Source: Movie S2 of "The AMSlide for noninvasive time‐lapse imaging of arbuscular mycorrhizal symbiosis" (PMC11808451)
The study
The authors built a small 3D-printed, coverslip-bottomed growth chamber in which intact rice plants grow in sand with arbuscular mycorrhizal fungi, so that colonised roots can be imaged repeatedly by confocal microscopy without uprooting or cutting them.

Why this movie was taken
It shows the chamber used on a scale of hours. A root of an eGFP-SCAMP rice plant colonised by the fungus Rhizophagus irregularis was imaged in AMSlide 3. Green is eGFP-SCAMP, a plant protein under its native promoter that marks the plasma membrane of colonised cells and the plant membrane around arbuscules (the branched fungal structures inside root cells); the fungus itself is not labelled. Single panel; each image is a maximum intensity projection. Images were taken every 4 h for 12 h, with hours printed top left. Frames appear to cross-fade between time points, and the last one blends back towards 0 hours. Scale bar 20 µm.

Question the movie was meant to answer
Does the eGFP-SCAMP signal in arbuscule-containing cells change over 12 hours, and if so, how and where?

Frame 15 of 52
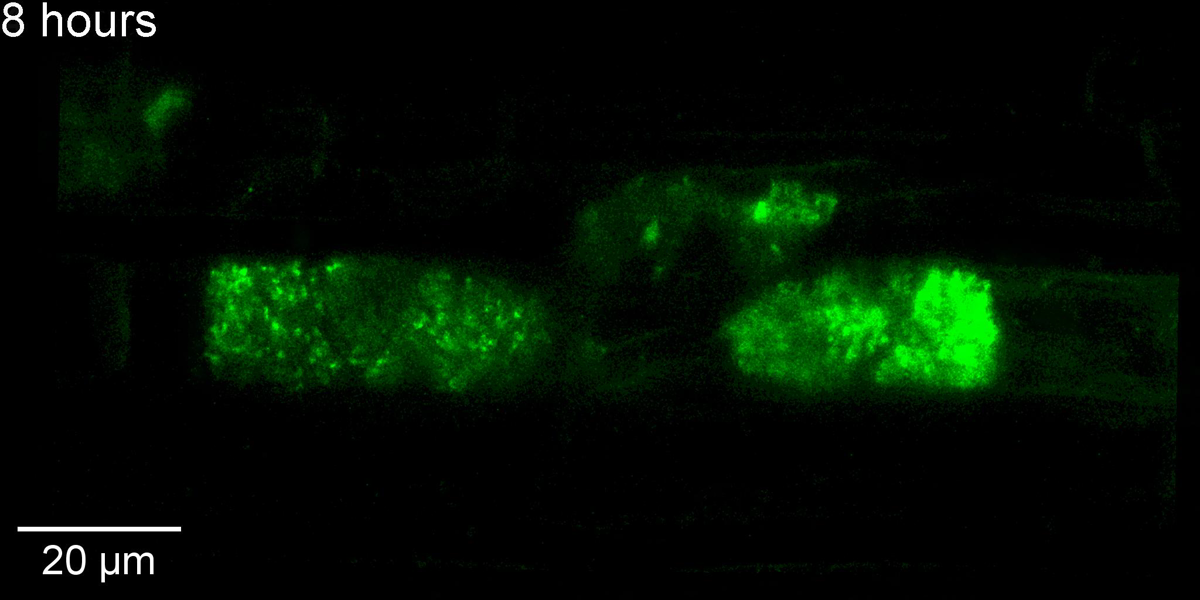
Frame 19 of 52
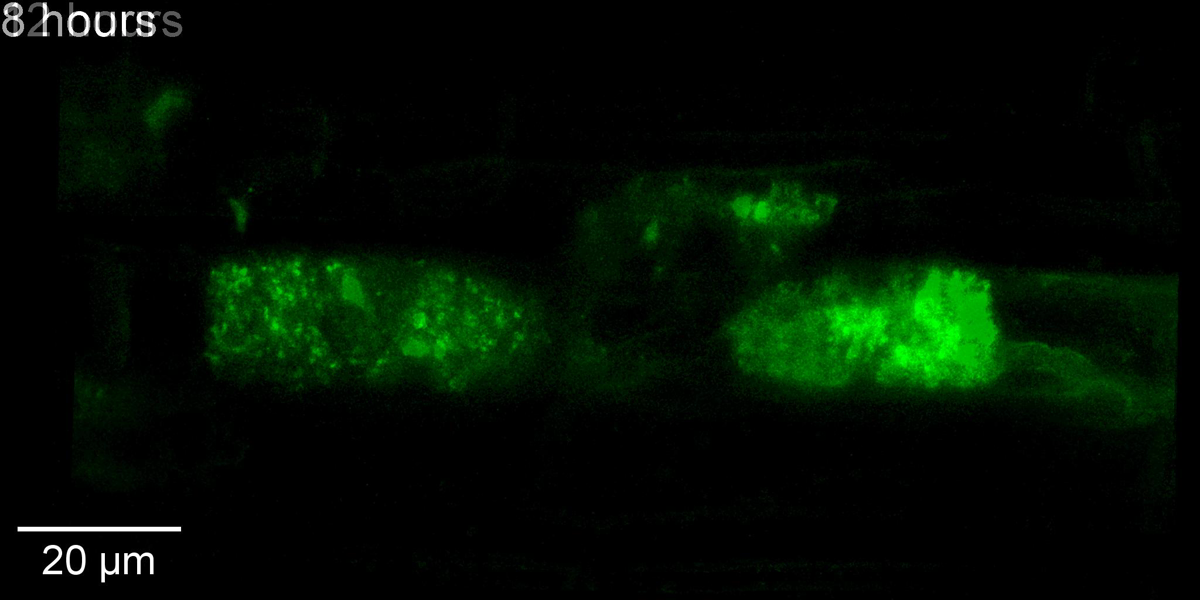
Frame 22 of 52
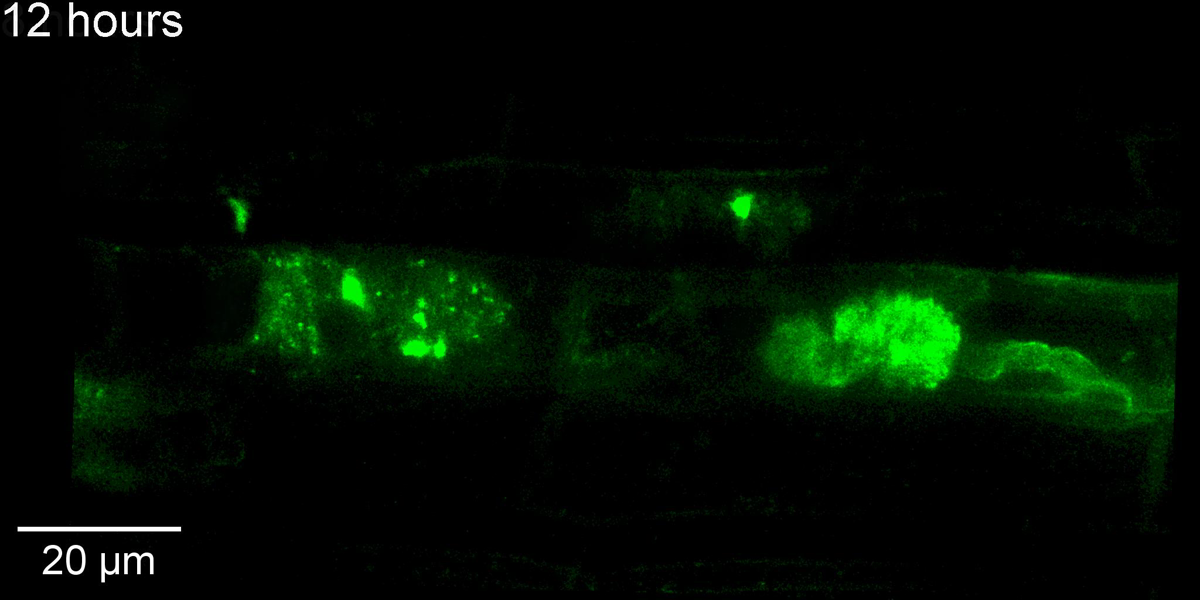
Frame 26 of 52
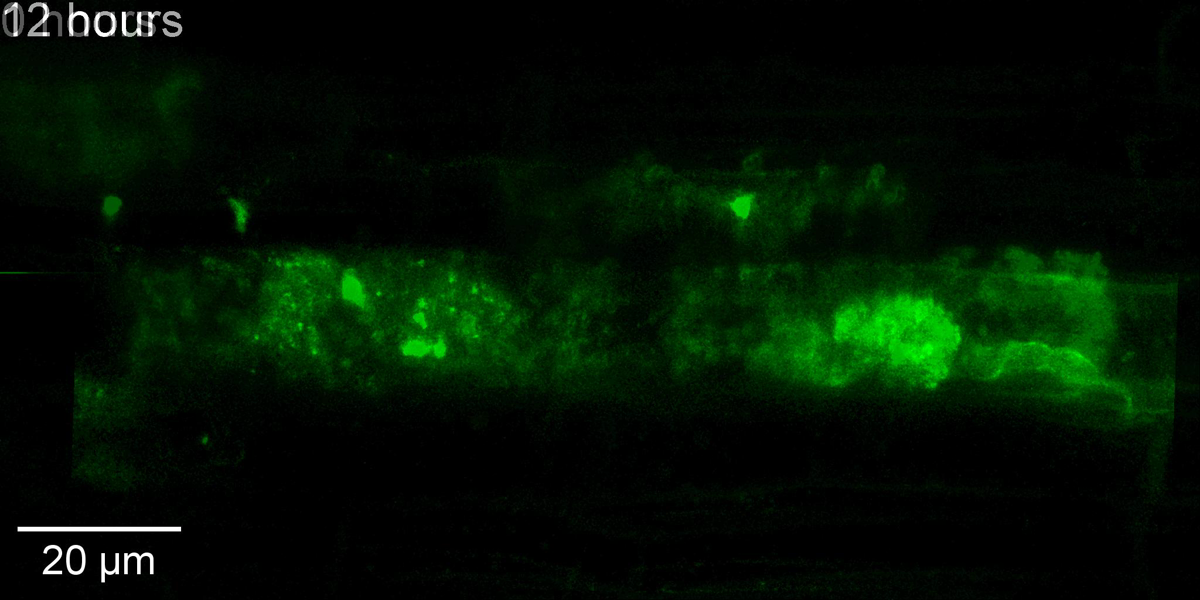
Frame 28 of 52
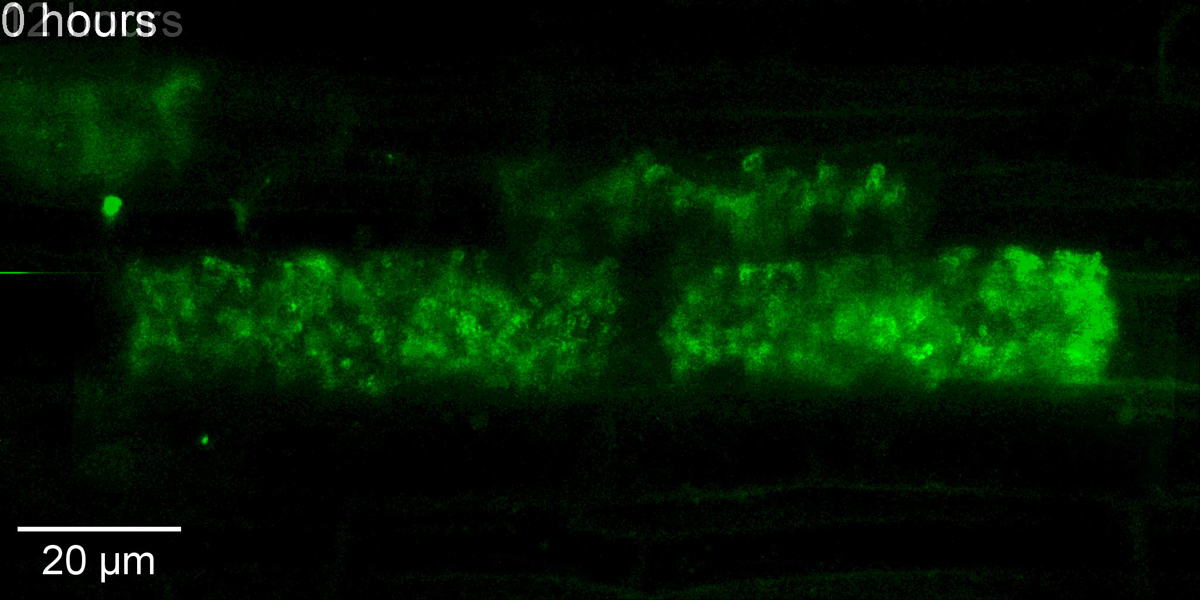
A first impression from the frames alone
A wavy, sleeve-like labelled profile becomes conspicuous in the vacated cell end. Seen: a thin undulating bright edge and a second edge near the side wall enclose a dimmer interior, leading from near the dense lobe toward the far cross-wall. It is not evident in the 8 h image and is sharp at 12 h. Inference: it could be plant membrane around a surviving trunk or collapsed hypha that was previously hidden or weakly labelled, a fold of plasma membrane detached from the wall, or a cytoplasmic or tonoplast fold left by the retreating arbuscule. A trunk sleeve gaining SCAMP late would be notable, because SCAMP is known to be strongest around fine branches, but the identity is open.

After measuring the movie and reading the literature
Labelled sleeve shows up as arbuscule collapses
When a fungal arbuscule in a rice root cell shrank, a wavy tube or fold of labelled plant membrane was seen in the emptied end of that one cell; it is most likely membrane around the fungal trunk or a vacuole-crossing strand, both already described for this marker.

As the second arbuscule shrinks away from one end of its cell, a wavy, double-edged profile is visible in the space it leaves. It is real, but it is one cell at one time point: 1 of 3 shrinking arbuscules in this movie. The other vacated ends are dim at 12 h. Its upper edge is 141-172 grey levels against 11-18 above it, the edges are about 2-3 µm apart, and it runs about 20 µm from near the dense lobe to the lower side wall.

What is missing should come first. No fungal stain, membrane-domain marker or z-stack is available, and the movie is four images joined by cross-fades. Neither identity nor timing of formation can be tested.

At 8 h the area was largely vacated, yet no clear copy of the profile was there: peaks are 28-35, and a matching test that detects a 5-10% spike gave 0.40, only slightly above its flipped nulls. That slight excess and a weak haze in the same place leave room for a dim or out-of-focus forerunner. The projection also changed: an upper-left arbuscule fades out, a lower-left cell enters, and this cell's side walls rise from 30/29 to 63/85 between 8 and 12 h. Depth or tilt could explain part or all of the brightening.

The most likely identity is plant membrane around a surviving trunk or coarse hypha (about 55%). In Movie S4 one undoubted trunk beside a collapsing arbuscule rises from 68 to 221 in a day, but the cell's plasma membrane rises too, so the ratio goes only from 4.2 to 6.5 and back to 5.1; tubes or rounded ends are seen beside 2 of 4 collapsing arbuscules there. Source Figure 2F arrows a curved profile outside a collapsed clump as the trunk. PMC13282384 places this marker on trunk and clumped branches in early collapse and on plasma membrane and transvacuolar strands in late collapse. A strand or vacuolar fold is the main rival, and S4 has such shapes too. In S1 a labelled outline fades within 45 minutes, by focus or biology, so four-hour gaps cannot order events.

The source text does not mention this profile and Figure 3B stops at 8 h, but the kind of structure is published. The premise that labelled trunk membrane in a collapsing cell would be notable does not hold. Only a gain of label on the trunk would be new. That is untested, and the source's FRAP, with no recovery around collapsed arbuscules, argues weakly against new synthesis. I score it low.

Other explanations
(1) Transvacuolar strand or cytoplasmic/tonoplast fold carrying SCAMP, about 28%. For: wavy form; S4 has a thin diagonal strand and a V-shaped fold in a vacated cell at day 2 (strand peak 52-63); PMC13282384 lists strands in late collapse. Against: paired edges 2-3 µm apart are more than one thin strand.
(2) A structure at another depth or in a neighbouring cell, brought into range at 12 h, about 15%. For: different cells visible, wall signal up two- to threefold from 8 to 12 h. Against: in projection it lies within this cell's side walls and points at the lobe. Not tested without a stack. A depth change can also act together with the best explanation or rival 1.
(3) Plasma membrane pulled off the wall, about 2%: side-wall lines remain in place.
(4) Codec or cross-fade artefact: excluded for the 12 h image (static frames, high contrast); gradual growth in frames 18-22 is an artefact.

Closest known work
Nearest: PMC13282384 (Nat Commun 2026, text opened, figures and movies not): same marker, host, fungus and chamber; early collapse with eGFP-SCAMP on trunk and clumped branches, late collapse with plasma membrane, transvacuolar strands and spots; 2 h time-lapses. It covers both leading identities. The passages read do not report trunk label rising within one cell. PMC11808451 (source, opened): Figure 2F, trunk label in a collapsed arbuscule, a still. Left as new: at most an unproven increase of sleeve label during collapse. Kobae and Fujiwara, cited by the source for strand and puncta mobility, was not found in the searches and not opened.

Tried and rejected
Frames 18-22 as formation: cross-fade. A raw template match was confounded by side walls (0.25-0.34) and was redone with a sleeve-only template, flipped nulls and spiked controls. The two loops as independent encodings: identical. A sleeve as a regular feature of collapse: not supported, 1 of 3 here. S4 trunk gain normalised to plasma membrane: about 1.6-fold, not 3-fold. Viewing Figure S5: not available. Searches found nothing closer than PMC13282384.

